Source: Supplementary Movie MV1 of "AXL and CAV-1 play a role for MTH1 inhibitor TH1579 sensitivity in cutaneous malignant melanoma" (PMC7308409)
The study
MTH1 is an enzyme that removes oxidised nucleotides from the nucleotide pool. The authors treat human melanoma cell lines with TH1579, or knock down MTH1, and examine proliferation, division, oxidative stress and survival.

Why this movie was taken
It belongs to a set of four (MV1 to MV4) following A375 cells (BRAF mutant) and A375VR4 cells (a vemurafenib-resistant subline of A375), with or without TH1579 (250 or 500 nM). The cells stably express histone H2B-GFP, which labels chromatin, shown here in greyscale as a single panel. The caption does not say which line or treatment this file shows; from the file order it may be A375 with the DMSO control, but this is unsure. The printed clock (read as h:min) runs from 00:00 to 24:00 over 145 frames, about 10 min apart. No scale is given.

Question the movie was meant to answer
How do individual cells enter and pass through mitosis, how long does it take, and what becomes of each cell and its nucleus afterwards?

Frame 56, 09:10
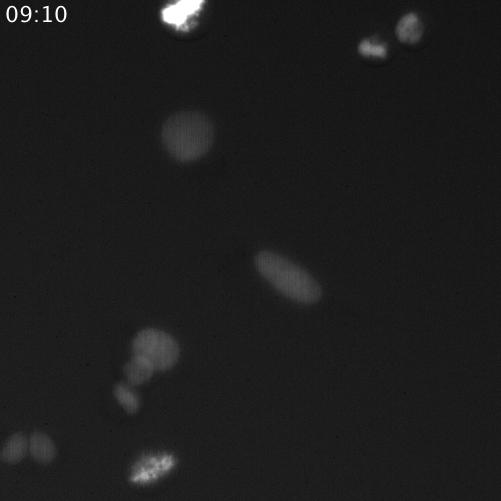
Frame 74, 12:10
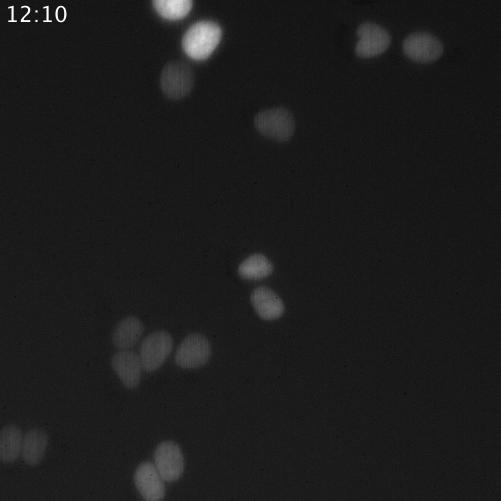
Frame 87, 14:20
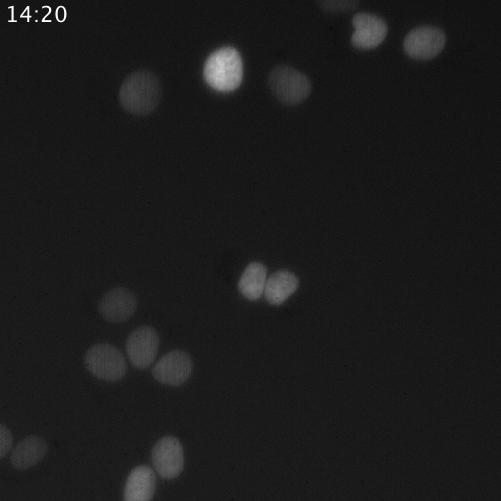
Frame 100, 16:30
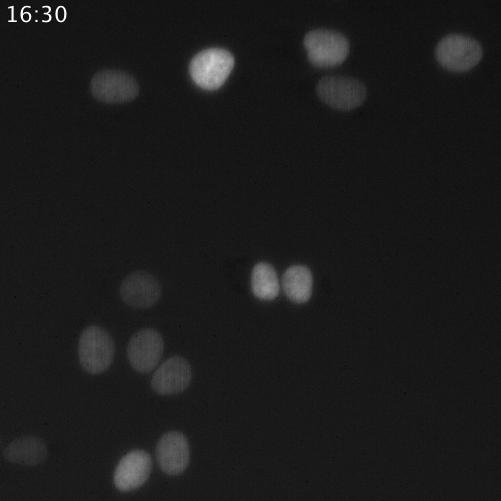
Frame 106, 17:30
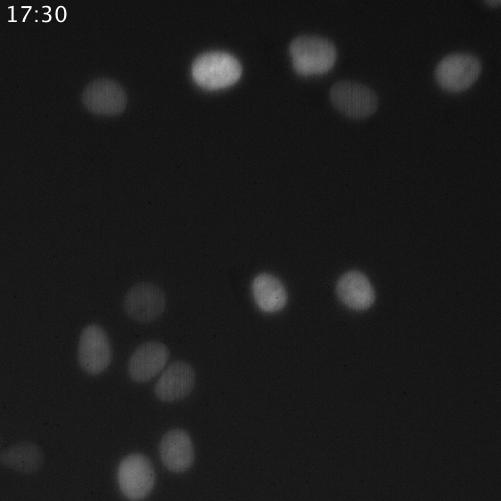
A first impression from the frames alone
Both daughters of the one prolonged mitosis have not re-entered mitosis 15 h later, a possible mitotic-duration memory. Seen: this mother is condensed by 07:10, plate-like by 07:20 and separates only by 09:00 (about 110 min, against about 20-50 min in its neighbours). Its two daughters keep smooth, enlarging, brightening interphase nuclei to 24:00. The cell born in the lower-left at 09:00 and a dim upper cell born later, at 10:20, do re-enter mitosis. Known: in other p53-competent human cells, daughters of mitoses longer than roughly 90 min can arrest in G1 through 53BP1-USP28-p53-p21, and A375 is generally reported as TP53 wild type. Inference: a natural delay in one cell may have crossed that threshold. The caution is strong: several daughters of quick mitoses are also undivided at 24:00, and this is one mother. If real, it matters for this study, because a drug that lengthens mitosis could stop daughters that divided normally.

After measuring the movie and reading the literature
Film ends too soon to show daughter arrest
One untreated melanoma cell took about 110 minutes to divide and its two daughters had not divided again 15 hours later, but the film stops just as other daughters begin to divide, so it cannot show that the slow division stopped them.

First, what could not be tested: the film ends when these daughters are 15.0 h old, it carries no p53, p21 or S-phase marker, and it contains one slow mother. Arrest, and any link to mitotic duration, therefore cannot be shown here.

The legend identifies the film as A375 in DMSO, so the slow division is untreated. The upper-right mother condenses at frame 44 and separates at 55, about 110 min; the other eight mitoses timed take 20-50 min. Its daughters are true sisters, each with half the mother's H2B-GFP. Both stay in interphase to 24:00: a texture measure that rises in three cells seen to condense never does so in them. The observation stands.

The inference does not. Of 13 other daughters followed, four re-enter mitosis, at 13.7-14.7 h, and nine are undivided, including one of the same age from a 30 min mitosis. The film ends just as re-division begins. From those 13, the chance that both sisters are undivided is about 0.11 if independent and up to 0.33 if sisters are alike, an estimate that rests on few cells.

Two other control films show later cycles. In MV3, three daughters of roughly 20 min mitoses re-enter at about 14, 15 and 16.5 h; in MV5, two daughters of a 30-40 min mitosis re-enter at about 16-17 h. Thus four of five pass 15 h and divide. These are the resistant subline; no parental A375 daughter was seen to divide after 14.7 h.

Evidence against my reading: both sisters sit in the late tail, a permutation test gave 0.029 (a floor caused by unequal follow-up), and one daughter's nucleus is smaller than its mother's was. The other is larger. Both brighten 6-8 fold, the most of the nuclei measured, but a daughter that divided brightened about five-fold; transgene expression is the likely cause, by inference.

The paper plots mitotic duration and immediate fate, and 110 min falls inside its control spread; I found no second divisions. Daughter arrest after mitoses beyond 60-90 min is established in RPE1 (PMC11821534), and TH588, a related MTH1 inhibitor, causes USP28/p53-dependent G1 arrest in H460 (PMC6789014).

Judgement: a correctly seen slow mitosis whose daughters' 'arrest' comes from the end of the recording. Stopwatch arrest remains possible, below one in ten. A 48-72 h film with p21 staining would decide.

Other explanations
(1) Mitotic stopwatch G1 arrest, about 8%. For: 110 min is beyond the 60-90 min threshold measured in RPE1; 2 of 2 daughters undivided. Against: one mother; 9 of 13 daughters of quick mitoses also undivided; the LM sister is the same age; no p53/p21/EdU; A375 p53 competence is outside knowledge, untested here.
(2) Cycle slowed but not stopped by whatever delayed the mother (mild damage, mis-segregation), about 10%. For: 1 of 2 daughters is notched early. Against: the sister is smooth, and notched nuclei in MV5 divide.
(3) Tracking error or missed mitosis, <2%. Against: mass conserved at birth; signal rises without halving.
(4) Brightening as a sign of arrest: not supported, as 1 dividing daughter also brightened about 5x; though the two daughters are the strongest brighteners measured, and rising CMV-driven H2B-GFP (vector stated) is an inferred cause.

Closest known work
PMC6789014 (opened, passages), nearest: TH588, a related MTH1 inhibitor, prolongs mitosis independently of MTH1 and causes USP28/p53-dependent G1 arrest in H460 cells. This already holds the drug implication; differs in compound, line and genetics.
PMC11821534 (opened, passages): RPE1 daughters arrest in G1 after mitoses beyond a sharp 60-90 min threshold, including stochastic variation; MDM2 is the timer. Same phenomenon as proposed. A375 is among its cultured lines; what was found in it was not read.
PMC4946878, PMC12815461, PMC11466822 (abstracts only): 53BP1-USP28-p53 arrest and review.
Left as new: at most one unproven spontaneous example in an untreated A375 cell.

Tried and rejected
Repeated frames: none. Saturation in the daughters: none. Permutation test (0.029): not used as evidence, because it reflects unequal censoring, but it leans against my reading. Drug movies: MV2 cells mostly arrest and die in mitosis; in MV4 one TH1579 cell divided after about 40 min (16->20) and a nucleus I take to be its daughter is undivided about 20 h later (sparse frames), with drug present, so no weight is put on it. Automatic tracking failed at birth for the middle pair; births were read by eye. MV6 not opened.

